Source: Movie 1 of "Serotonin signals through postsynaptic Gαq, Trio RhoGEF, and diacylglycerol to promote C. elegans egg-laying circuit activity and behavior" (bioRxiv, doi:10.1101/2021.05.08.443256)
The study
The authors use genetics, optogenetics, drugs and calcium imaging to study how G protein (Gαq) signalling and its effectors act in the egg-laying circuit of the nematode C. elegans.

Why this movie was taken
It shows wild-type animals in the absence or presence of 10 µM PMA, a phorbol ester that mimics the lipid messenger diacylglycerol. Freely behaving adult hermaphrodites, 24-30 h past late L4, carry GCaMP5 (calcium sensor) and mCherry (reference) in the vulval muscles. Colour shows the GCaMP5:mCherry ratio, blue for low calcium and red for high, with a colour bar at lower right. Animals were on PMA or solvent-control plates for about 1.5-2 h, then filmed under an agar chunk through a 20x objective, one exposure every 50 ms, for 10 min. A hand-steered stage keeps the worm in view. No clock or scale bar is visible in the frames seen; playback speed and the order of the two conditions are not known.

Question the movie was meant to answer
What does vulval muscle calcium do over time in wild-type animals, and does it differ between the conditions without and with PMA?

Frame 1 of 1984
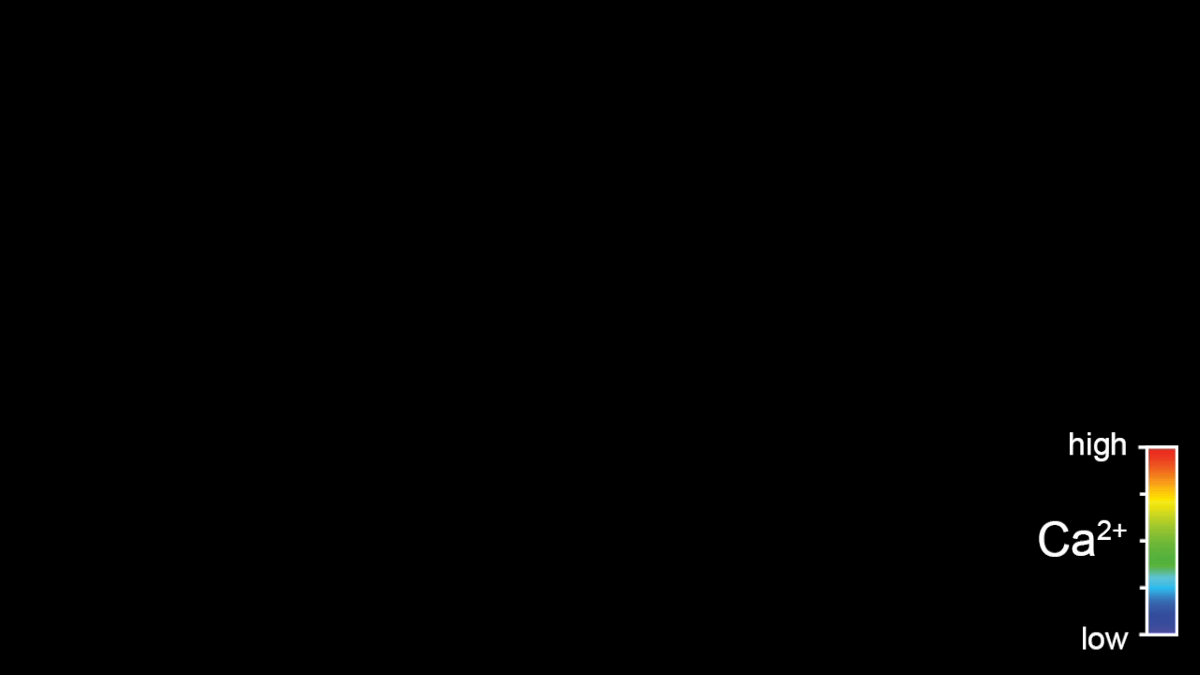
The egg-laying circuit of C. elegans ends in the vulval muscles, the vm1 and vm2 cells placed around the vulva in anterior and posterior groups. From other work, the HSN neurons release serotonin and neuropeptides that make these muscles excitable, the VC neurons release acetylcholine onto vm2, and stretch from eggs stored in the uterus adds feedback. The circuit alternates between quiet periods of roughly 20 minutes and active bouts of a few minutes. In a bout, many calcium transients cause only weak twitches, largely in vm1; when vm1 and vm2 contract together, the vulva opens and an egg is expelled.

Gαq (EGL-30) promotes this activity partly through phospholipase Cβ, which makes IP3 and diacylglycerol. PMA replaces only the diacylglycerol arm, probably acting through UNC-13 in transmitter release, protein kinase C, or other C1-domain proteins in neurons or muscle. The experiment asks whether that is enough to change how often, how strongly or how jointly the muscles fire. Because GCaMP5 is divided by mCherry, a rising ratio should report calcium rather than movement or focus.

No worm or muscle signal is present yet, only the calcium scale, so the blank field is not evidence of resting muscle, and neither circuit state nor treatment can be judged.

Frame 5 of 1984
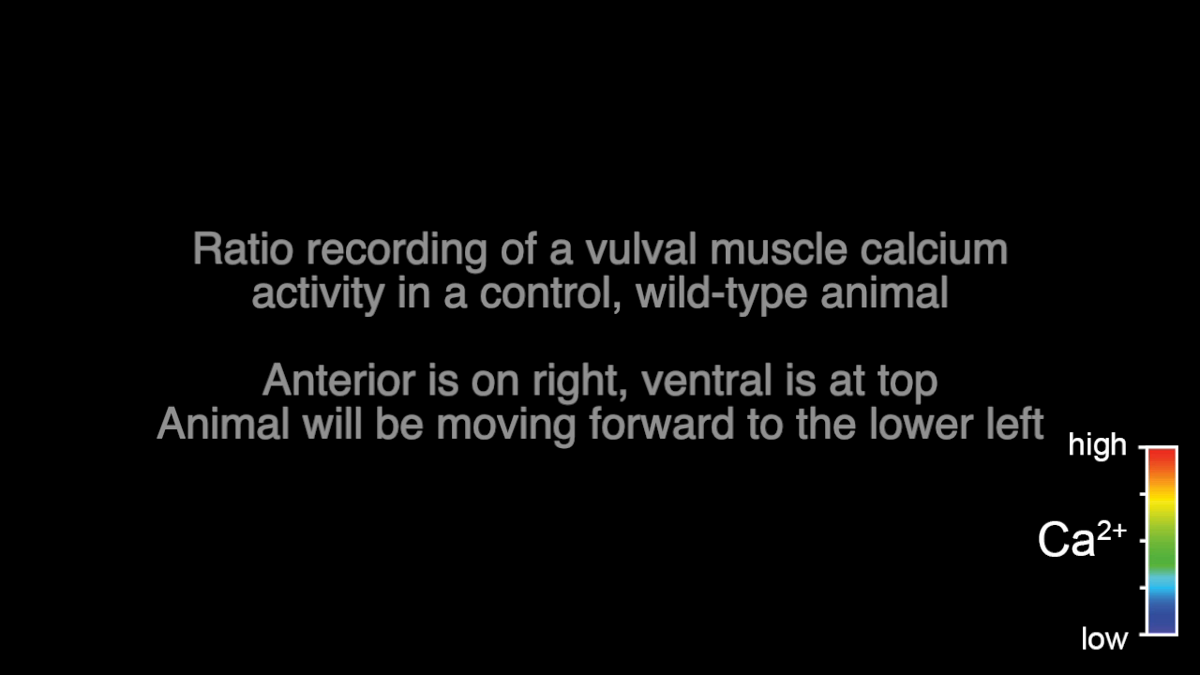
The control animal comes first: the title card announces a wild-type worm without PMA, which settles the order of conditions left open earlier. Its vulval muscles will therefore be driven by the animal's own Gαq signalling, transmitter release and egg-stretch feedback, with diacylglycerol at whatever level its cells make. That makes it the baseline for judging PMA. From other work, an untreated adult could be in either a quiet or an active egg-laying phase, so sparse or frequent transients in this one animal would not by themselves define the control state.

The card places the vulva-bearing ventral side at the top and the head to the right, yet says the worm moves forward to the lower left. Forward crawling leads with the head, so these fit only if the body bends or turns, or one label is wrong. Anterior and posterior muscle groups should be named cautiously. No muscle is visible yet, so calcium cannot be judged.

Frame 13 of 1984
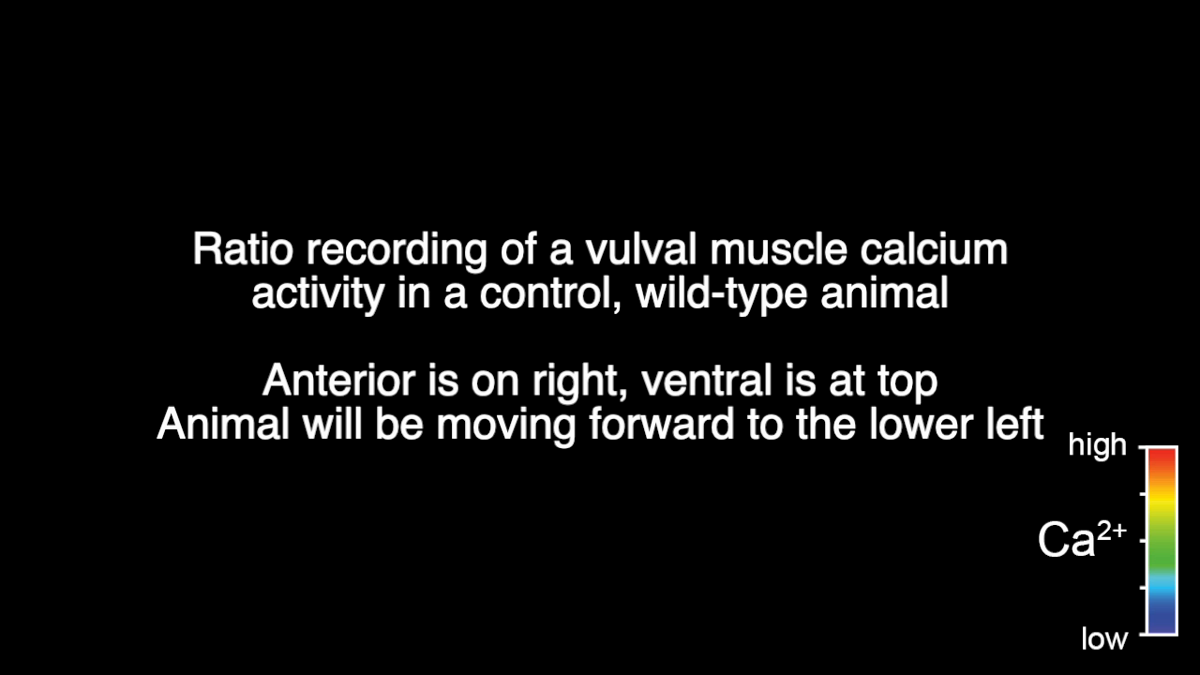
The control worm's vulval muscles are still not on view: only the title card has become fully legible, so this interval carries no information about calcium, contraction or egg laying, and the baseline remains unmeasured. The change is a title fade, not a biological signal.

When the muscles do appear, the useful test will be whether calcium rises in one muscle group or in the anterior and posterior groups together. From other work, local or uneven transients accompany weak twitches, while a joint rise across vm1 and vm2 accompanies vulval opening and egg release. How often each kind occurs in this untreated animal, rather than any single bright moment, is what the PMA animal should be compared with. The card's wording is unchanged, so the conflict between head position and direction of crawling still stands.

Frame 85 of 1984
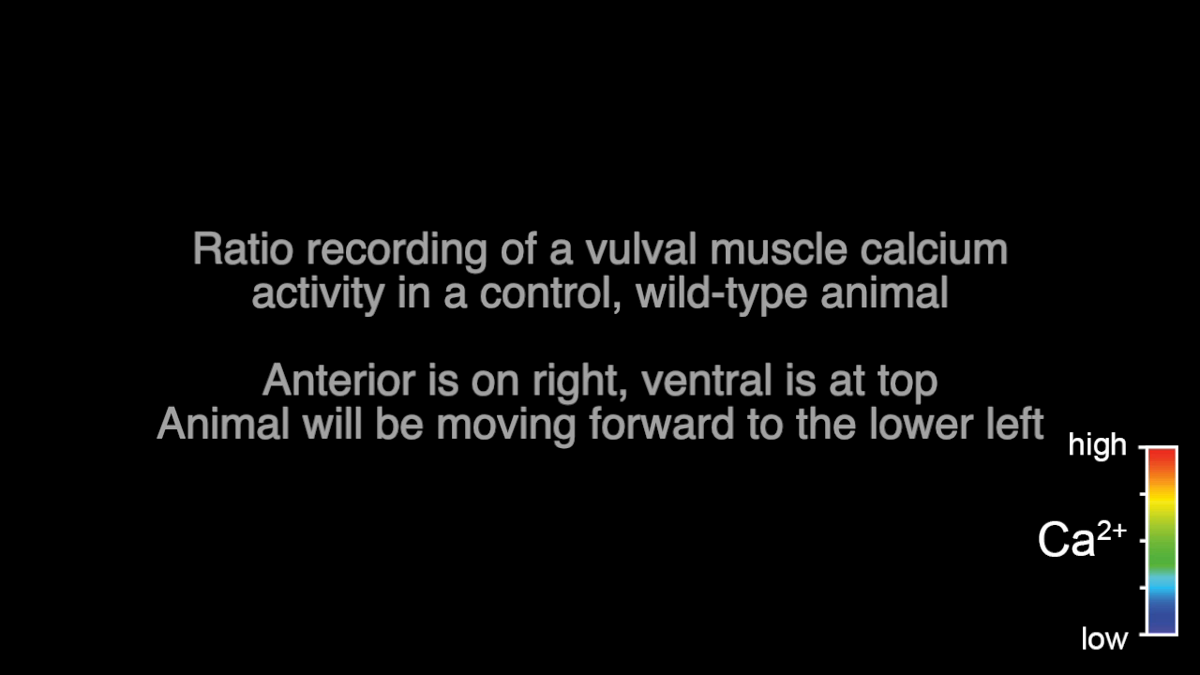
The control worm's vulval muscles remain out of view: the title card is only fading, so these frames add nothing about calcium, contraction or egg release, and the untreated baseline is still unmeasured. The fade suggests that the recording is about to begin, but it says nothing about whether this animal is in a quiet or an active egg-laying phase.

When the muscles appear, their first ratio level should not be taken as rest, because the clip could open during a transient. Resting calcium is better judged from the level the muscles return to between transients. That matters for the comparison with PMA, since diacylglycerol signalling could in principle raise the resting level, make transients more frequent, or help the anterior and posterior groups fire together, and each would point to a different change in muscle excitability or synaptic drive.

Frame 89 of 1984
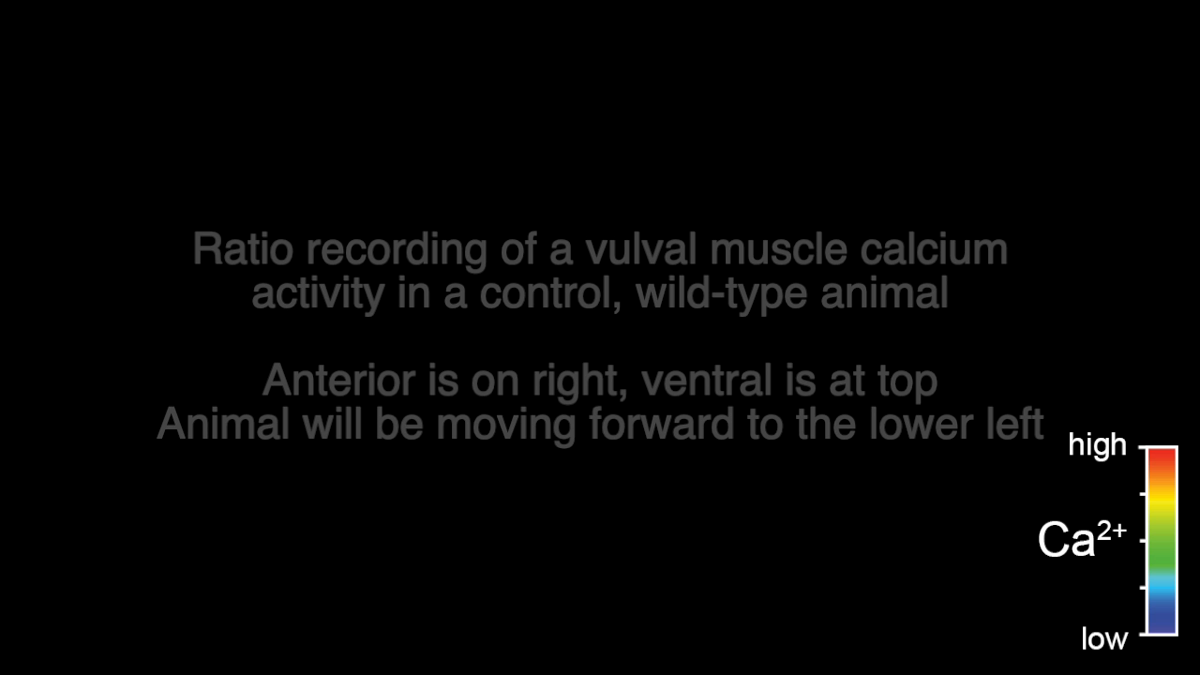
The control worm's vulval muscles are still hidden behind the fading title card, so nothing has been learned yet about their calcium, their contraction or egg release. The only change is the card growing dimmer, which has no biological cause, and the untreated baseline remains unmeasured.

One point is worth settling before the muscles appear. The worm crawls freely, and from other work the vulval muscles can show weak calcium transients in phase with body bends, because acetylcholine from the ventral cord's locomotor neurons probably reaches them as well as the body wall muscles. A transient in this animal that recurs with each bend would therefore suggest locomotor input rather than an egg-laying bout driven by HSN. The same check should apply to the PMA animal, since a drug that changed crawling could alter the muscle rhythm indirectly.

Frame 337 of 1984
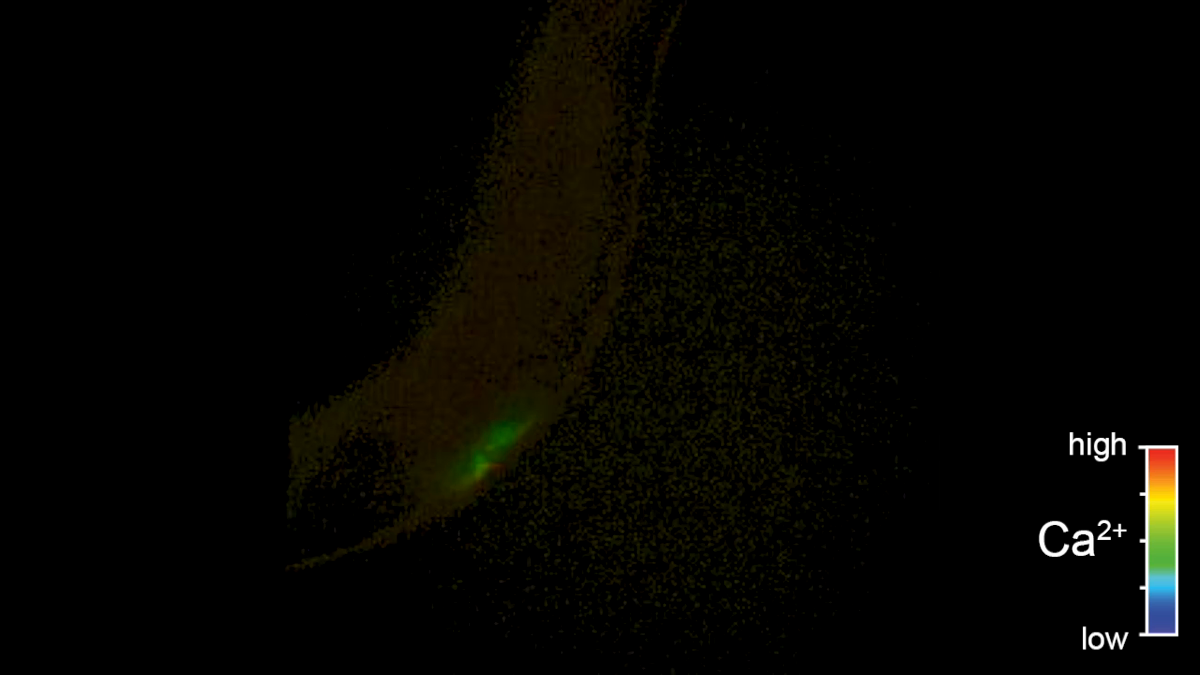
The control worm's vulval muscles fire one strong, brief calcium transient from an otherwise steady level. The GCaMP5:mCherry ratio is middling in both muscle groups at first, jumps near the top of the scale by about frame 225, holds there for roughly 20 frames, and is back down by about 270. That repeated return level is the first estimate of rest.

The rise is uneven: the group farther from the head, probably posterior, reaches the ceiling while its partner rises only partway. The muscles were therefore partly recruited together, but the two groups do not move apart and no egg leaves, which fits a twitch rather than full opening. It begins as the vulval region leaves an outward curve and approaches a ventral bend. In other recordings vm1 twitches at this phase, when VB and VA neurons release acetylcholine (PMC5142809), so locomotor input is a plausible trigger; one event cannot exclude HSN or VC drive.

The earlier head-direction conflict disappears: the body arches round, so the head end leads toward the lower left. The dim body signal is probably gut autofluorescence, not muscle calcium.

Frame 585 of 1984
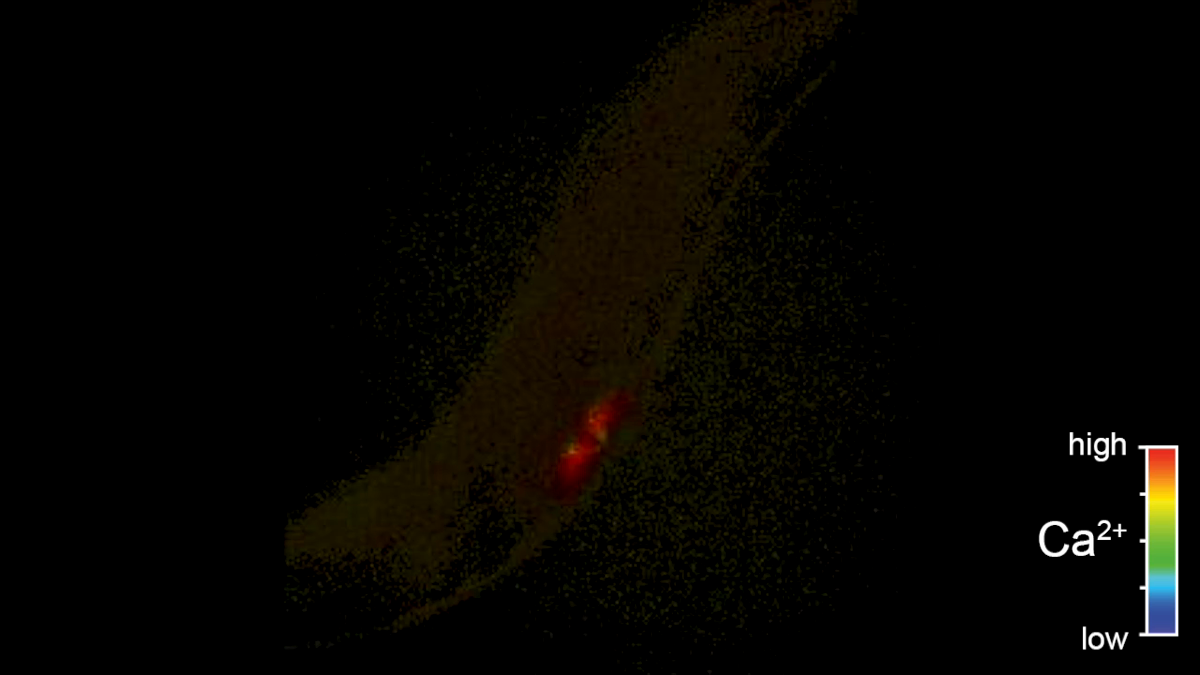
The control worm's vulval muscles move from a single twitch to repeated joint transients and then to a contraction that appears to open the vulva and release an egg, so this animal is in an active egg-laying bout. The posterior group jumps to the ceiling by frame 361, its partner catches up by 397, and both recover only partway by 425 before firing together again at 445-457. They are near rest by 493-505.

Both groups then rise again and are at the top of the scale by 529. They move apart until the distance between them has about doubled at 541, as pulling the vulva open would produce, and then close back together. As they close, a rounded body outside the ventral body line becomes lit, at 545-561. It was not lit just before, although the muscles were equally bright. A newly laid egg catching muscle fluorescence is the likeliest explanation; briefly everted vulval tissue is possible.

The rises near 361-397 and 445 accompany ventral bending, consistent with locomotor input. The opening comes with the body nearly straight, so bending alone explains it poorly; HSN and VC drive with egg-stretch feedback, recruiting vm2, probably contributes.

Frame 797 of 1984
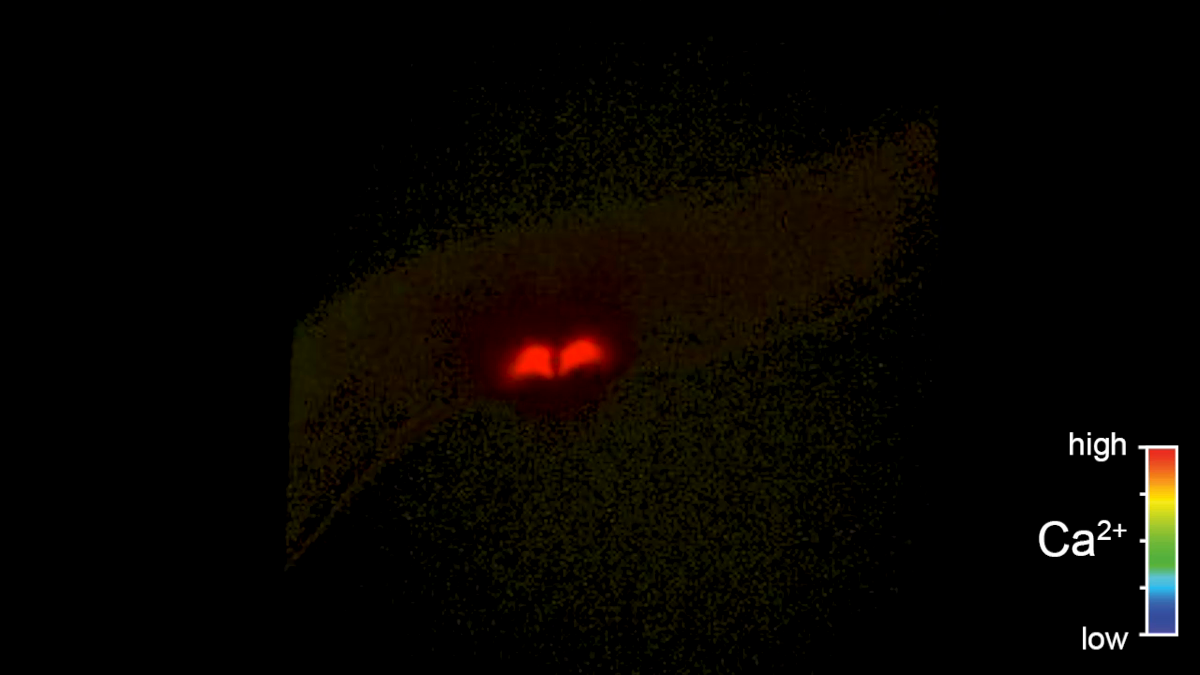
The control worm's vulval muscles finish one strong transient, rest, and then contract jointly in a way that again appears to open the vulva and release an egg. Calcium falls unevenly after frame 585: by 656 the posterior group is near rest while the head-side group still has a high patch. By 691 to 726 both sit around the familiar middling level, so clearance keeps pace with release and entry and there is no lasting rise.

Both groups begin rising together near 740, the posterior one reaching the ceiling by about 761 and its partner by 769-773. The groups then draw apart, most abruptly at 793, and are close together again at 797. At that moment a rounded body outside the ventral body line becomes lit; at 789-793 equally bright muscles lit nothing there. It probably is a laid egg lit by muscle fluorescence, although everted vulval tissue could look similar. Whole-muscle recruitment, probably including vm2, suits strong HSN and VC drive on stretch-sensitised muscle.

The muscles stayed quiet while the body curved ventrally at 691 to 726, which weakens bending as a sufficient trigger.

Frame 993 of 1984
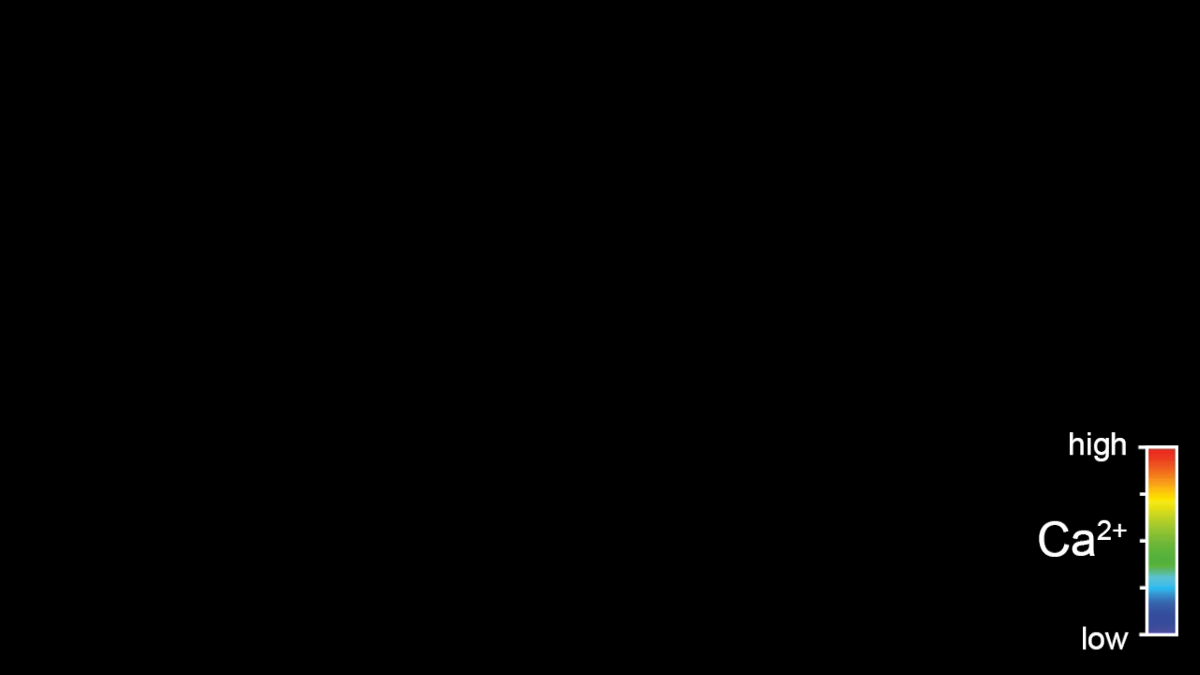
The control worm's vulval muscles end their fullest joint transient and return to rest, so even whole-muscle recruitment does not lock calcium high. Both groups are still at the top of the scale but dimmer at frame 830; the posterior group falls first, its partner follows, and both sit near the familiar middling level at 895 and 928. Pumps and exchangers probably restore calcium once synaptic drive and voltage-gated entry stop. The head-side group again stays slightly higher, suggesting slower clearance or a longer drive there.

The lit body outside the vulva fades over 801-817 and drifts tailward relative to the vulva while the muscles are still nearly as bright. An egg left on the plate as the worm crawls forward would do this, which strengthens the case for release.

Calcium falls as the vulval region passes onto the outside of a body curve. That timing suits withdrawal of locomotor acetylcholine, although a transient that simply ran its course would look the same. At 960 the field edge cuts the muscles, so the high ratio there is unreliable; back in view by about 977, they are near rest. The blank field at 993 marks the end of the control clip. This animal's activity is therefore intermittent: twitches and egg-laying contractions separated by recovery.

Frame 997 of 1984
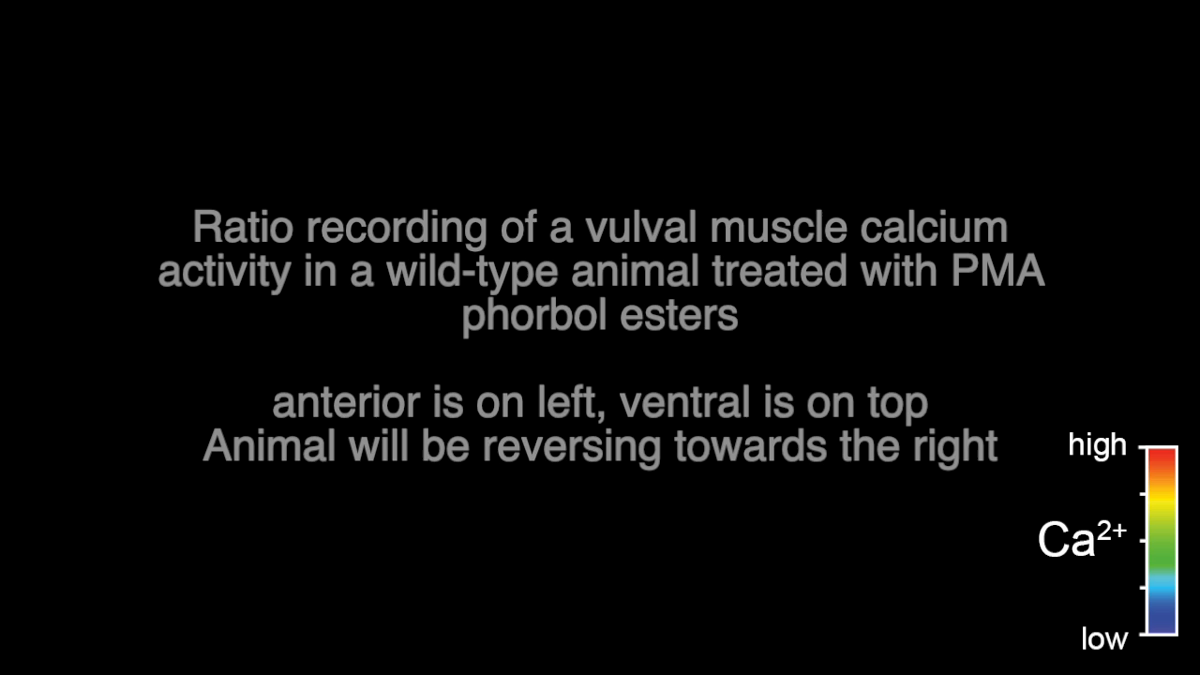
The PMA-treated animal comes next, confirming that the control clip has ended, but its vulval muscles are not yet visible and the drug's effect cannot be judged. After about 1.5-2 h on PMA, the circuit will be seen in sustained treatment rather than at drug onset. Diacylglycerol kinases do not clear PMA as they clear diacylglycerol, so C1-domain targets probably stay engaged. If that has already driven egg laying, the uterus may hold fewer eggs and give less stretch feedback, partly offsetting stronger synaptic or muscle drive.

The card puts the head at left and has the animal reversing to the right, which is consistent because the tail leads in a reversal. From other work, reversal uses different ventral cord motor neurons and sends body bends from tail toward head. Locomotor input might therefore reach the posterior muscle group first, so a difference in firing order from the forward-crawling control need not be due to PMA.

